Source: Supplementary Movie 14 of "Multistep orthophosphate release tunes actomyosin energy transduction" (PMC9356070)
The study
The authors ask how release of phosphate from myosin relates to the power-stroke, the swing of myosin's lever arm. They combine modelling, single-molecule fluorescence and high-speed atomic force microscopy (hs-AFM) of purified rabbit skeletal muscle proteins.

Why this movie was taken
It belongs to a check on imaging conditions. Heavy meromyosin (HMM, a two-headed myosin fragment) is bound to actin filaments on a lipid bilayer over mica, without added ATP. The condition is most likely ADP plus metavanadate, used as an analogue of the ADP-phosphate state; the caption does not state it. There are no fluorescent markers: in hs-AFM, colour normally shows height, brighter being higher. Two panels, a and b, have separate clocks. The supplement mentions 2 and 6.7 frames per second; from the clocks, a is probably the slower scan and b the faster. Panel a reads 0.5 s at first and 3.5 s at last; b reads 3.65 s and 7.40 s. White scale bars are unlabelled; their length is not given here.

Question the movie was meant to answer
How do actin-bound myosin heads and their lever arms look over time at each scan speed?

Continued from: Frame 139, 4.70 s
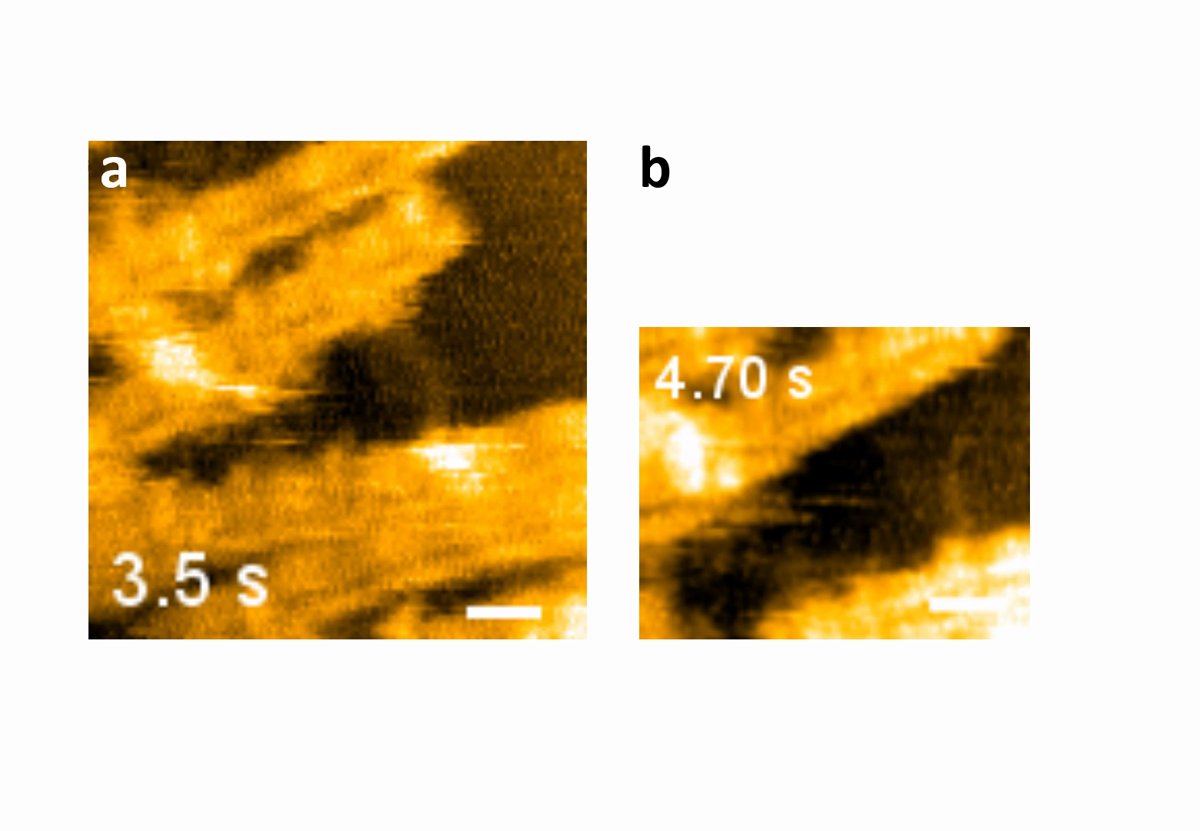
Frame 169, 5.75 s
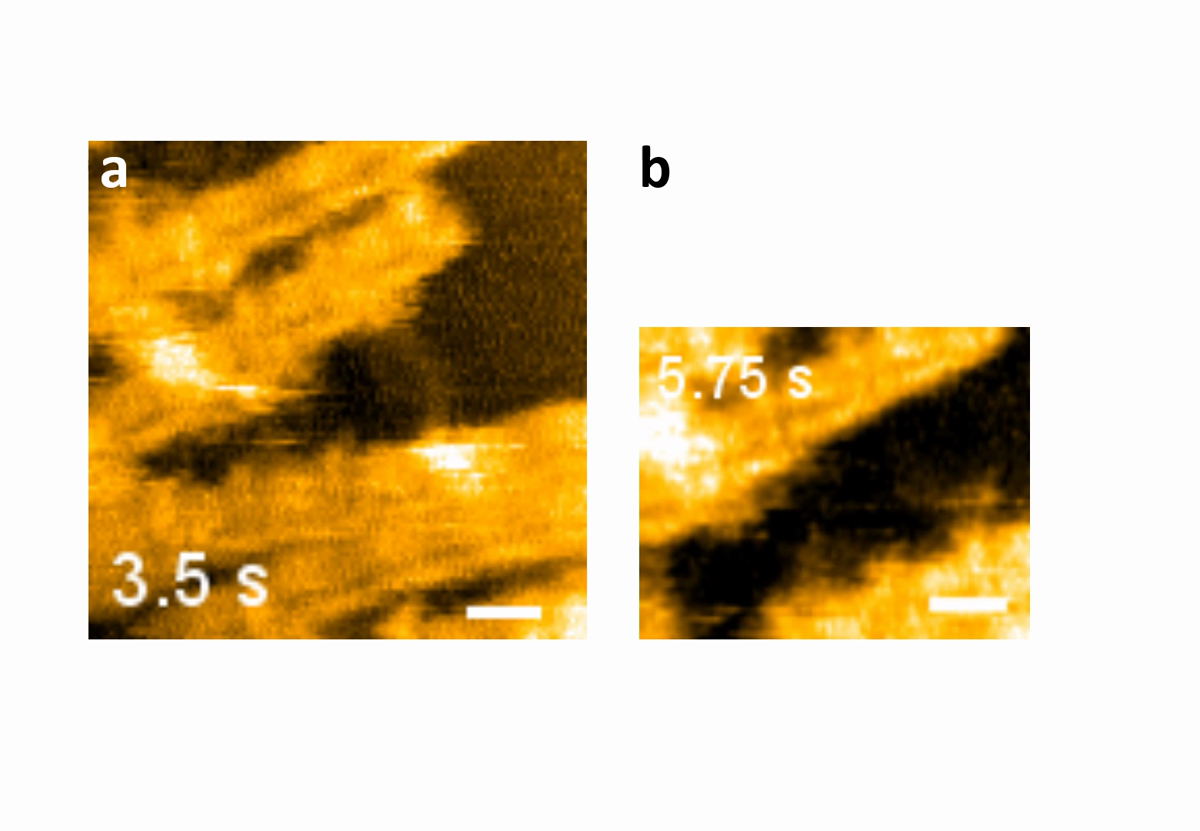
The third ridge's actin, with its attached protein, shifts to and fro across its own length, while the blunt-ended ridge stays put. The third ridge's gap-facing edge draws back to about a third of a scale bar from its 4.55 s line by 5.00 s, returns at 5.15 s and then retreats again in part; the opposite flank, straight throughout, hardly moves, so field drift is not the cause. At the narrow end, protein height reappears with streaks at 5.15 to 5.30 s and 5.60 s, and is interrupted by a dark cleft at 5.75 s. A weakly held filament or bundle, jostled by thermal motion or the tip, explains this better than permanent HMM release. A lobe of intermediate height near the blunt-ended ridge at 5.00 s is largely gone by the next scan, again suggesting mobile protein.

The tall site opposite persists with a changing outline, as a bound but flexible HMM cluster might, though neither heads nor lever swings can be resolved. The bilayer outside the gap darkens from 5.00 s, probably a contrast change, and leaves the strand's foot as a faint smudge higher than the surface on either side until 5.60 s. That favours protein there, though it no longer spans the gap.

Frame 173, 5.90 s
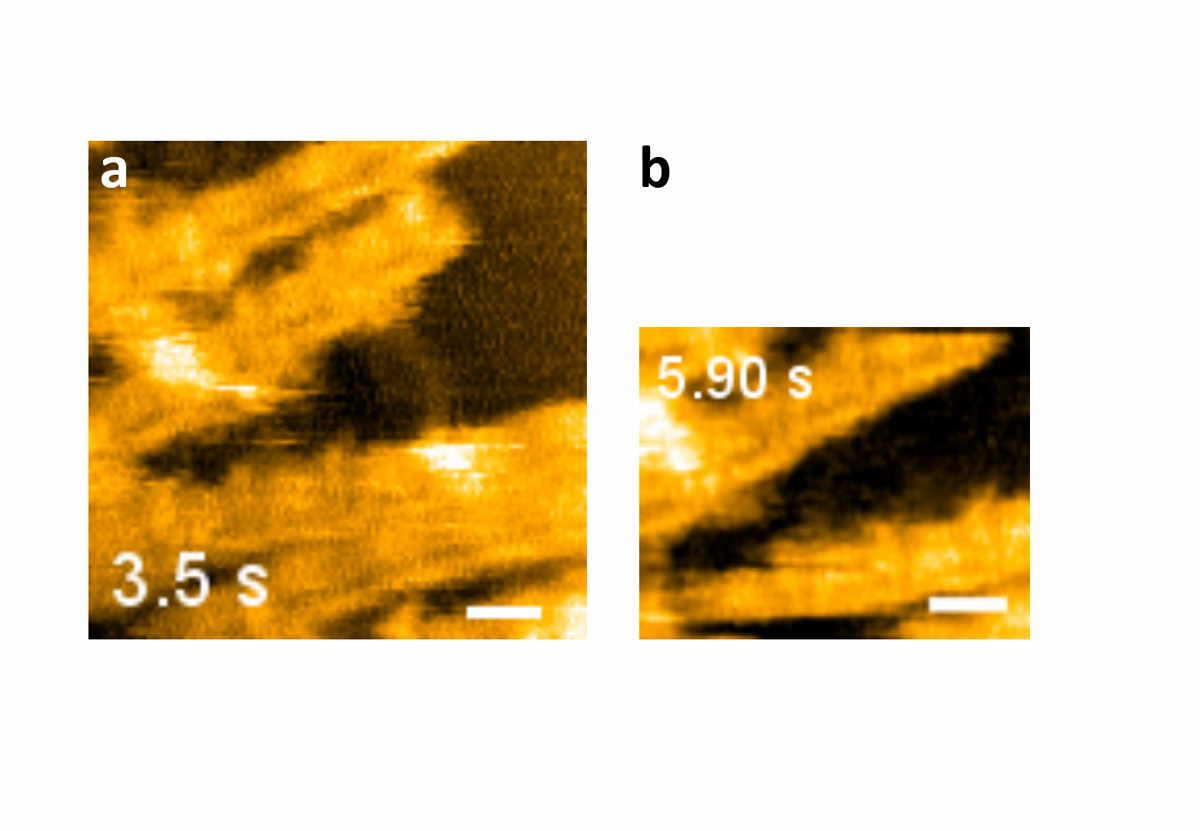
A loosely held actin segment in the third ridge, with its attached protein, is probably shifting sideways on the bilayer, now toward the blunt-ended ridge. Within 0.15 s the ridge's gap-facing edge advances by about 0.6 of a scale bar along its middle, its narrow-end part returns as a continuous lengthwise band where there was a dark cleft, and a new low slot opens along its far side. Recovery of a whole band favours a mobile filament or bundle over separate HMM molecules rebinding.

The gap-facing flank of the blunt-ended ridge barely moves, so uniform drift does not explain this, though distortion within one scan could. The slot may be one of the ridge's earlier lengthwise grooves brought into view. The tall site opposite persists with a smaller tall area, but contrast also softens, so HMM loss cannot be inferred. Weak attachment or tip pushing explains the movement more simply than motor-driven sliding, and no lever arm is resolved.

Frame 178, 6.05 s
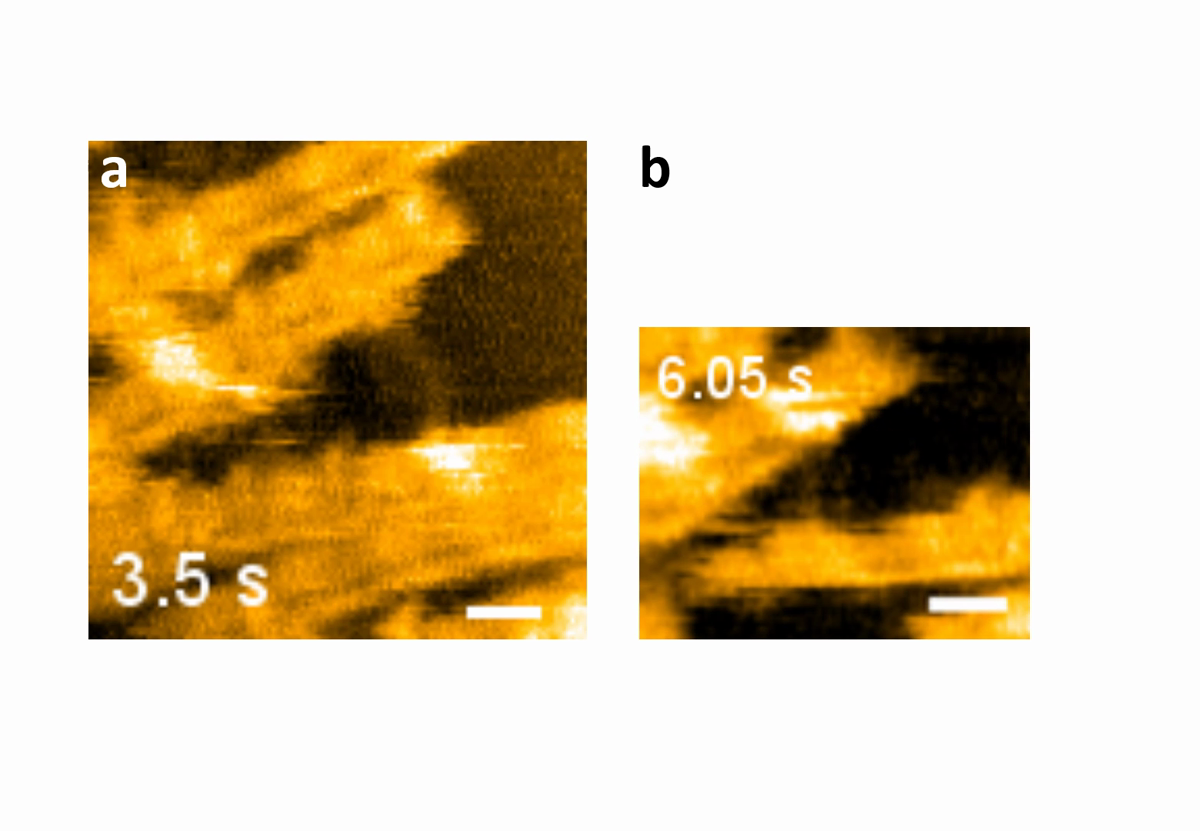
The third ridge's actin, with its attached protein, keeps moving sideways as a band toward the blunt-ended ridge. The slot on its far side widens and its narrow-end part partly fills the cleft with streaked, intermediate-height material. A second step the same way within 0.15 s supports a mobile filament or bundle over distortion of a single scan. Since the tall site and the flank of the blunt-ended ridge hold position, uniform drift is unlikely.

The blunt-ended ridge now loses about a scale bar's length from its far end, leaving low surface there, while a very tall, streaked patch appears on its gap-facing flank just behind the new end. Perhaps a loosely held end segment broke off or was pushed back and piled up, or HMM lifted or regrouped there; tip disturbance could produce both. The remaining flank keeps its line, so motor-driven sliding is not indicated, and no lever is resolved. Later scans must show whether the loss lasts.

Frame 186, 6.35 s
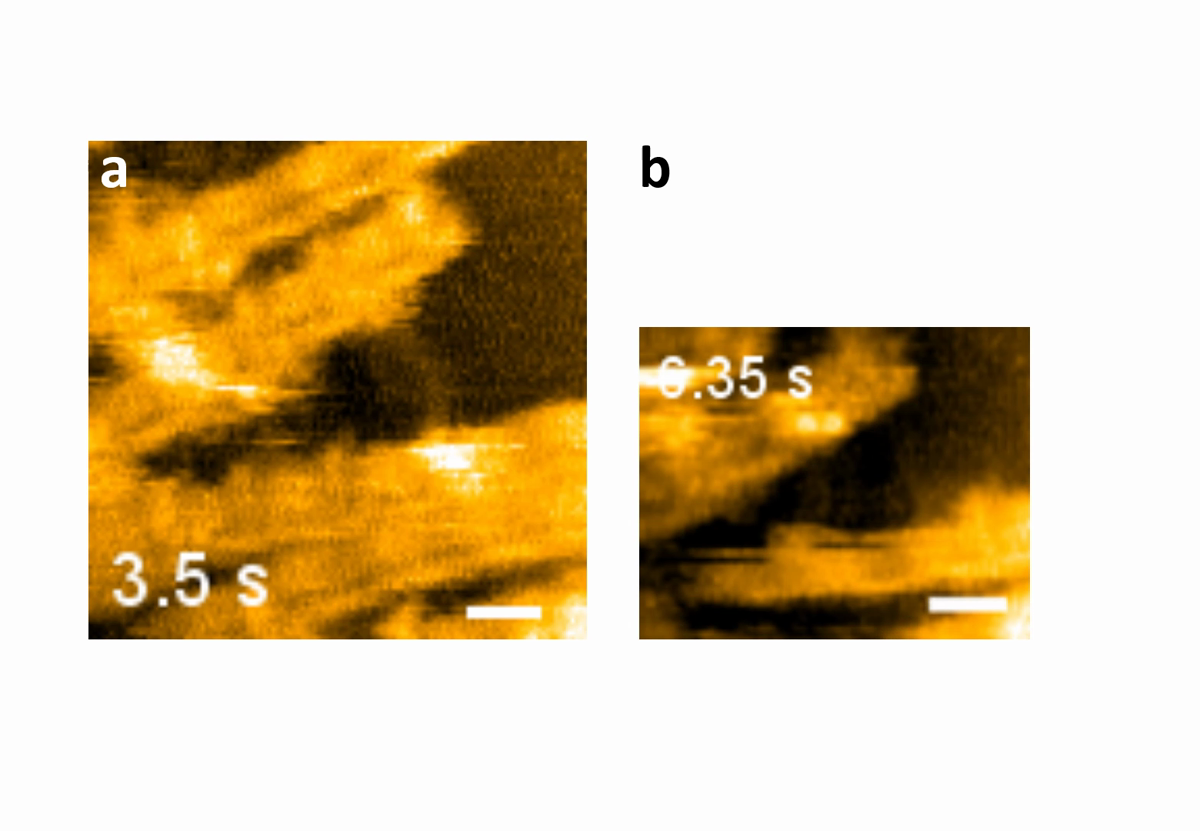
The third ridge's actin, with its attached protein, stops advancing and partly settles back: by 6.20 s its far-side edge has moved outward and the slot has narrowed. Its narrow end reaches fully across at 6.20 s, leaving only a small dark pocket, but is dark and streaked again at 6.35 s. A weakly held filament or bundle fluctuating, or pushed by the tip, fits these reversals better than directed sliding.

The blunt-ended ridge does not recover its lost end in two more scans, so real removal or displacement is now more likely than a momentary tip fault. The tall patch behind that end becomes compact at 6.20 s, then drops to two small neighbouring peaks. These could be HMM heads, but their identity is unproven and no lever swing can be read. The opposite tall site, prominent until 6.20 s, falls nearly to the level of the ridge around it at 6.35 s, while a streaked tall patch appears farther from the gap. HMM may have moved away from the site, or the tip may have shifted it.

As contrast changes, the bilayer outside again stands above the gap floor along a broad edge, as at a bilayer step; no separate strand is visible now.

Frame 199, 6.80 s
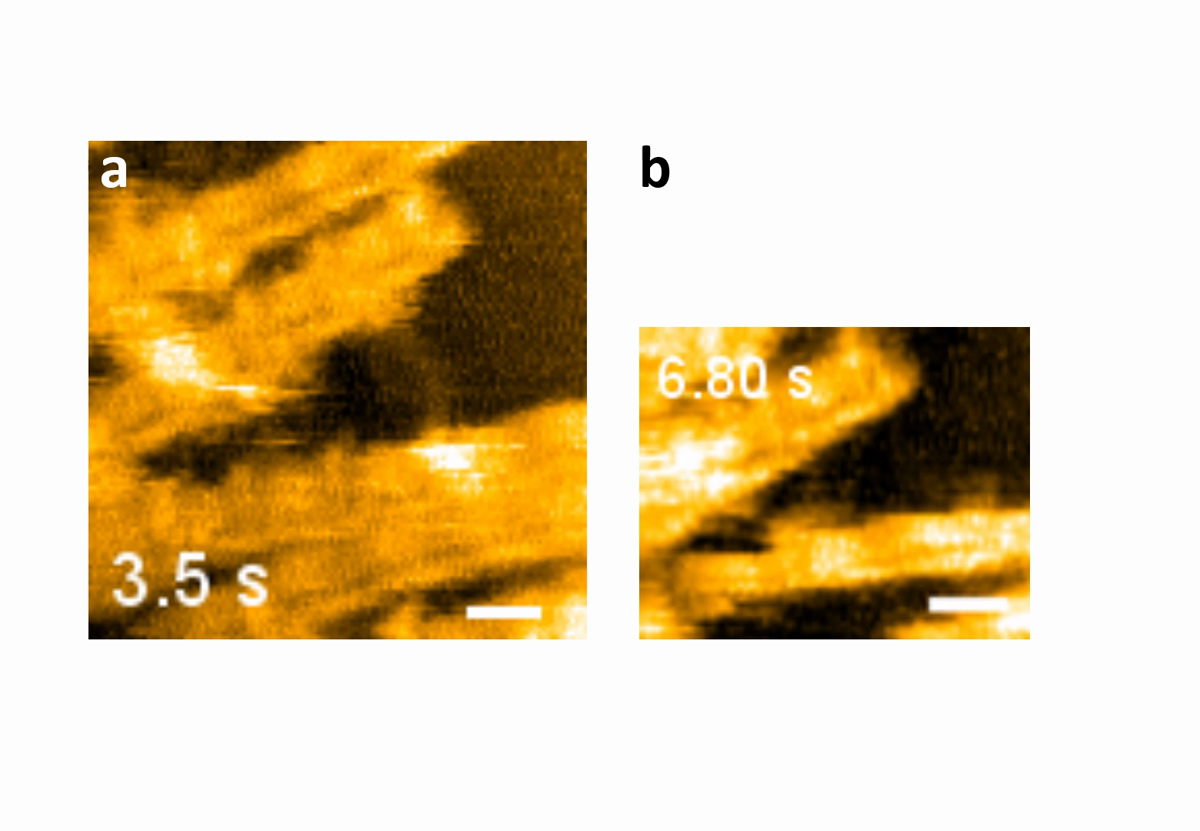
The third ridge's actin and attached protein re-form a continuous band at the narrow end of the gap by 6.50 s and keep it through 6.80 s, so the cleft was again reversible. A weakly held filament or bundle settling back explains this better than separate HMM molecules rebinding.

Looser protein changes beside it. The tall site on the opposite ridge stays nearly level with its surroundings at 6.50 and 6.65 s, then stands high again at 6.80 s, relative to its own ridge as well as in absolute height, so protein has probably gathered there again after about half a second. Ragged, intermediate-height material lies along the blunt-ended ridge's gap-facing flank at 6.50 s and partly at 6.65 s, but that flank is straight at 6.80 s. The third ridge's raised gap-facing shoulder, growing until 6.65 s, drops sharply in the same scan, leaving only a low remnant. Loosely held HMM may have moved from either flank, but contrast sharpens at 6.80 s and one scan cannot show whether the loss lasts.

The blunt-ended ridge's shortened end holds its new position, supporting lasting loss or displacement. The two small peaks vanish by 6.50 s and stay absent, weakening their reading as stably bound heads. No lever swing is resolved.

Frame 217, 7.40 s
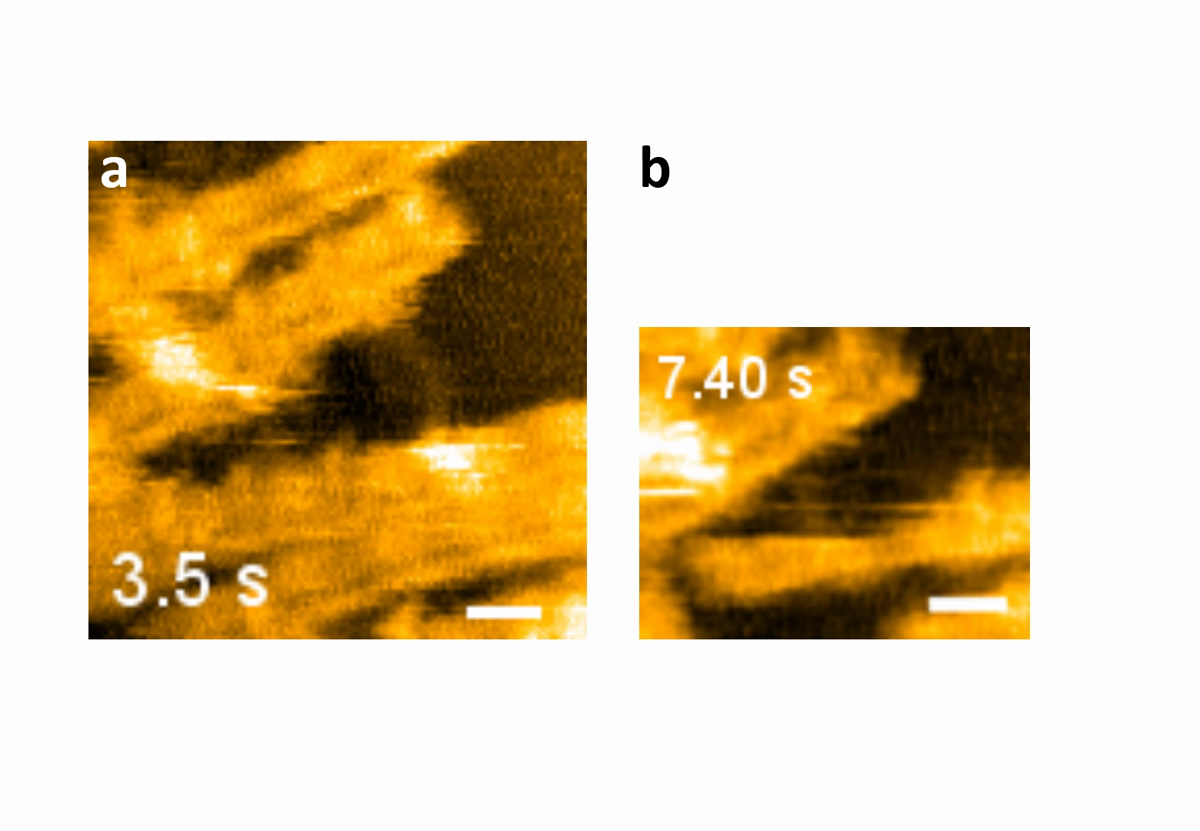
The third ridge's actin and attached protein keep fluctuating back and forth to the end of the series, which fits a weakly held filament or bundle jostled by thermal motion or the tip. Near the narrow end its band is broad at 6.95 s, thin and streaked on the gap side at 7.10 s, and broad again at 7.25 and 7.40 s. At 7.25 s the whole band lies nearer the blunt-ended ridge, by about a fifth of a scale bar, and a second, parallel band rises in the far-side slot, leaving only a thin dark seam between them. By 7.40 s that second band is gone and the slot is open. A neighbouring filament swinging in and out for one scan could produce this, as could a tip-driven displacement. Such reversals argue against motor-driven sliding.

The gap-facing shoulder stands up again from 6.95 s and its wide-end part persists, so its drop at 6.80 s did not last. The blunt-ended ridge keeps its shortened end and nearly straight flank. The tall site opposite remains prominent as a probable HMM cluster, while a small peak beside it lasts from 7.10 to 7.25 s and is gone at 7.40 s.

Faster scanning thus exposes changes within 0.15 s that panel a could miss, but streaking leaves tip effects possible, and neither speed resolves a lever swing here.

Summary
Actin filaments lie on a lipid bilayer with heavy meromyosin (HMM), whose two heads bind actin through lever arms that swing in the working cycle. Without added ATP, sustained cycling is not expected; ADP-vanadate, if present, probably holds some heads in an ADP-phosphate-like state. In panel a (0.5–3.5 s) the protein-rich ridges, probably actin carrying HMM, keep their arrangement after an early common drift. Tall protein beside the narrow end of the gap recurs with changing outline, tall material on the third ridge comes and goes, and a faint strand spans the gap from 1.0 s on.

Panel b (3.65–7.40 s) shows faster change. Ragged protein leaves the blunt-ended ridge's flank by about 4.1 s, taking the strand's join with it, and that ridge loses about a scale bar of its far end at 6.05 s without recovering it. The third ridge shifts back and forth sideways from 4.70 s, most strongly at 5.90 s, while the opposite flank hardly moves. Weak attachment, thermal motion or tip pushing explains this better than motor-driven sliding.

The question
The movie answers this partly for the bound protein and not at all for lever arms. At the slower scan (0.5–3.5 s), the actin-HMM assemblies look mostly stable between scans, with tall patches, possibly clustered HMM, changing height and outline. At the faster scan, changes occur within 0.15 s: the third ridge moves by up to about 0.6 of a scale bar in one scan, and the other ridge's end is lost at 6.05 s. Panel b shows the same filaments later, so scan speed and elapsed time are confounded. The study's supplement reports two lever-angle peaks at each speed (about 57° and 87° at 2 frames per second, 68° and 101° at 6.7), but no such angle can be read here: filaments are crowded and no single head or lever can be followed. In sparser fields of companion movies, separate side projections are visible on single filaments.

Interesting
1. The third ridge's band moves reversibly (4.70–7.40 s), and at 7.25 s a second band fills its far-side slot for one scan. Filaments or bundles may be only partly anchored to the bilayer. I am fairly sure of the movement and unsure of its cause. Varying tip force and bilayer charge, and imaging actin alone, would separate tip pushing from thermal motion.

2. The blunt-ended ridge loses flank material by about 4.1 s and its end at 6.05 s, both lastingly apart from brief ragged flank material at 6.50–6.65 s. HMM may have detached, or a filament segment broken away. I am fairly sure of the loss, not of what left. Height profiles against bare actin, and phalloidin-stabilised filaments, would help.

3. Tall protein beside the narrow end of the gap recurs through both series, but falls nearly level with its ridge at 6.35–6.65 s and is prominent again by 6.80 s. HMM may cluster, leave and return there, perhaps linking neighbouring filaments through its two heads. My confidence in HMM is low, because overlapping filaments could look alike. Comparing HMM with single-headed S1, varying HMM concentration and then adding ATP to release heads would test this.

4. The strand across the gap stands above the surface on both sides in every slow scan from 1.0 s, and its foot does so until 5.60 s. HMM may bridge two filaments there, as similar strands in a companion movie suggest, though a bilayer step seems to run along the same line. My confidence is moderate that it is protein and low that it is one molecule. Adding ATP should dissolve a bridge but leave a bilayer step.

